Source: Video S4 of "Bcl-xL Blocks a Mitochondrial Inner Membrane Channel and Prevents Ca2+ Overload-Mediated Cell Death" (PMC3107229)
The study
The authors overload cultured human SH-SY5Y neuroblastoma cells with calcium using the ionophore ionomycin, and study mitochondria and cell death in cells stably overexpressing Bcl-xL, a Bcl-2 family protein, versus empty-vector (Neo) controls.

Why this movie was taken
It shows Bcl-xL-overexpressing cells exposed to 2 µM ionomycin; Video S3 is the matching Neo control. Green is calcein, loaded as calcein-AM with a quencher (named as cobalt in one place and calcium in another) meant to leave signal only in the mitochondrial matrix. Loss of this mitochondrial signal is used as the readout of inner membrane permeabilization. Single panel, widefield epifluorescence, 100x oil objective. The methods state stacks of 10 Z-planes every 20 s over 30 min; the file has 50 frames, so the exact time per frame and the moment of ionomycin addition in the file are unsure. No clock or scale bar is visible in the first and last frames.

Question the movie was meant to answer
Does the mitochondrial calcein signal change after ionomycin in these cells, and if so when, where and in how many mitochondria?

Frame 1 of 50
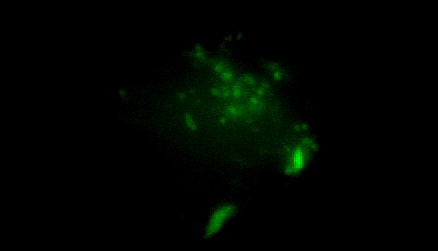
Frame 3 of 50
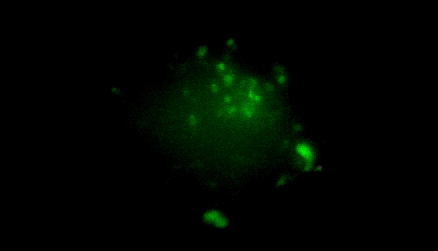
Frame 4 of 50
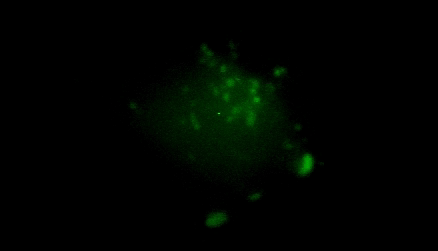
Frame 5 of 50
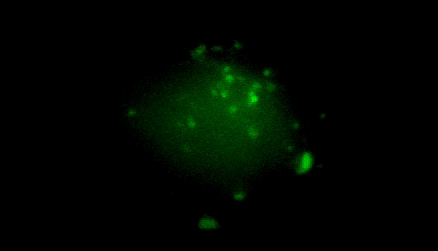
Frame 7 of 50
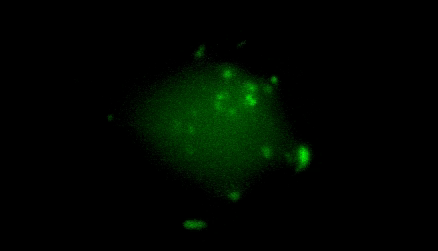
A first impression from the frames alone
A long silent lag, then a roughly steady rate of openings: a cell-wide gate seems to switch on near frame 39. Seen: no secure loss through frame 38, then about eight losses in twelve frames, spaced one to three frames apart and not clearly accelerating. If mitochondria opened independently at a constant risk from the start, such a long empty period followed by this many events would be unlikely. Inference: a shared condition (matrix calcium load, phosphate, ATP or potential collapse) is probably reached first, and individual thresholds then set the order. The notes place Neo losses in frames 31-46, so Bcl-xL may act more on the rate or fraction of openings after the gate than on its timing. One cell each and unknown addition times limit this.

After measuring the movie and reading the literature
Mitochondria hold calcein, then leak one by one
In one calcium-overloaded cell with extra Bcl-xL, no clear dye loss is seen for 38 frames and then eight mitochondria empty one by one; this is real and already plotted in the paper, but a cell-wide switch is neither shown nor fully excluded.

Not shown first: no test here measures a gate. That would need matrix calcium, potential and known addition times in many cells; we have one cell per condition. A spiked-in loss test for the hazy early frames, a hand check of every track, and a Neo refit including two early gradual declines were not run.

What is seen is solid. In the Bcl-xL cell, eight mitochondria go from bright to empty within one or two frames, first empty at frames 39, 41, 42, 43, 45, 48, 48 and 49, while four of four control spots hold or brighten. Their tracks begin by frame 14, with some uncertain linking in the crowded region. No clear abrupt loss comes earlier, though faint spots and slowly fading edge bodies remain ambiguous. A constant risk from the start is very unlikely.

The gate does not follow. A lag also arises if every mitochondrion needs time to reach its own limit. In the Neo cell, where nearly all mitochondria empty, loss risk climbs from 1/30 to 12/17 over four three-frame bins, then scatters on small numbers; spread-out times fit better than a switch with constant rate (AIC 167.5 against 184.1). But a lag with rising risk fits nearly as well (168.8), and in the Bcl-xL cell the constant-rate switch is better by 3.4-3.7 AIC, an advantage that individual thresholds reproduce in 17% of simulations. So rising risk is measured in one Neo cell; individual limits are the simplest cause, and a gradual shared change, such as the second calcium rise in Figure 2, remains possible.

The idea that Bcl-xL acts more on rate than timing rests on frame numbers. Figure 6 implies about 30 s per frame for Bcl-xL and 25 s for Neo, while Methods say 20 s. First losses are at about 18.8 and 11.9 min on the figure clock, or 12.5 and 9.5 min at 20 s: later with Bcl-xL either way. Figure 9, 15 cells per point, agrees. Fewer mitochondria are also lost by the end, so rate and timing may both change.

Figure 6f already plots this cell, including three of the eight losses, and the text reports delay and asynchrony. The Figure 6b panel labelled time 0 matches frame 37, just before the first loss, rather than frame 1, and the clocks disagree, so absolute times are uncertain. The nearest other paper opened, PMC11701880, shows one-by-one mitochondrial loss under another ionophore. The finding is real but ordinary.

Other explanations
(1) Gradual shared rise in risk, e.g. the second calcium rise, about 30%. For: Fig. 2 shows it about 10-11 min after ionomycin, near Neo onset. Against: similar in Bcl-xL cells, whose calcein onset is later; measured in other cells. Loss times alone cannot separate it from individual thresholds.
(2) Sharp gate then constant hazard, about 10%. For: AIC in the 1 Bcl-xL cell. Against: the 1 Neo cell. Potential collapse as the trigger fits poorly because TMRM falls within about 2-6 min in other cells.
(3) Late ionomycin addition, about 4%. Figure 6 axes imply time 0 near f1 (inference); haze, shape and motion change from the first frames. The addition is not visible.
(4) Earlier losses hidden by haze, focus or tracking, about 20% as a partial contributor, not exclusive of the others. It can lengthen the silence but cannot make the 8 late losses.
(5) Constant risk from f1: about 1%.

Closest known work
Nearest: the source paper PMC3107229 (opened): same cell, losses, lag and Bcl-xL delay; left over is only the survival fit and the clock/label mismatch. PMC11701880 (opened by passages): ionophore ferutinin gives abrupt single-mitochondrion TMRM loss, read as differing sensitivity; differs in stepwise dose and in measuring potential. PMC5487341 (opened by passages): ionomycin did not alter calcein/cobalt in cardiomyocytes and other ionophores moved calcein independently of CypD; a caution on this readout. PMC9146742, PMC3950152, PMC9313431: search abstracts only, not opened.

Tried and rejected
Rescaling, exposure or focus as the cause of the 8 losses: 4 of 4 controls hold. Constant hazard from f1. Haze as a measure of release: it rises to f21 without clear losses, though it also rises during f38-50 alongside them. Spatial wave: none found, low power. Apparent Neo loss at f18 (206,112): tracking slip, really about f32, not added to the fit. Neo (254,141) and (245,140), f23-25: gradual, unresolved, excluded. Frame-number comparison of Neo and Bcl-xL: unsafe, because Figure 6 implies different intervals.

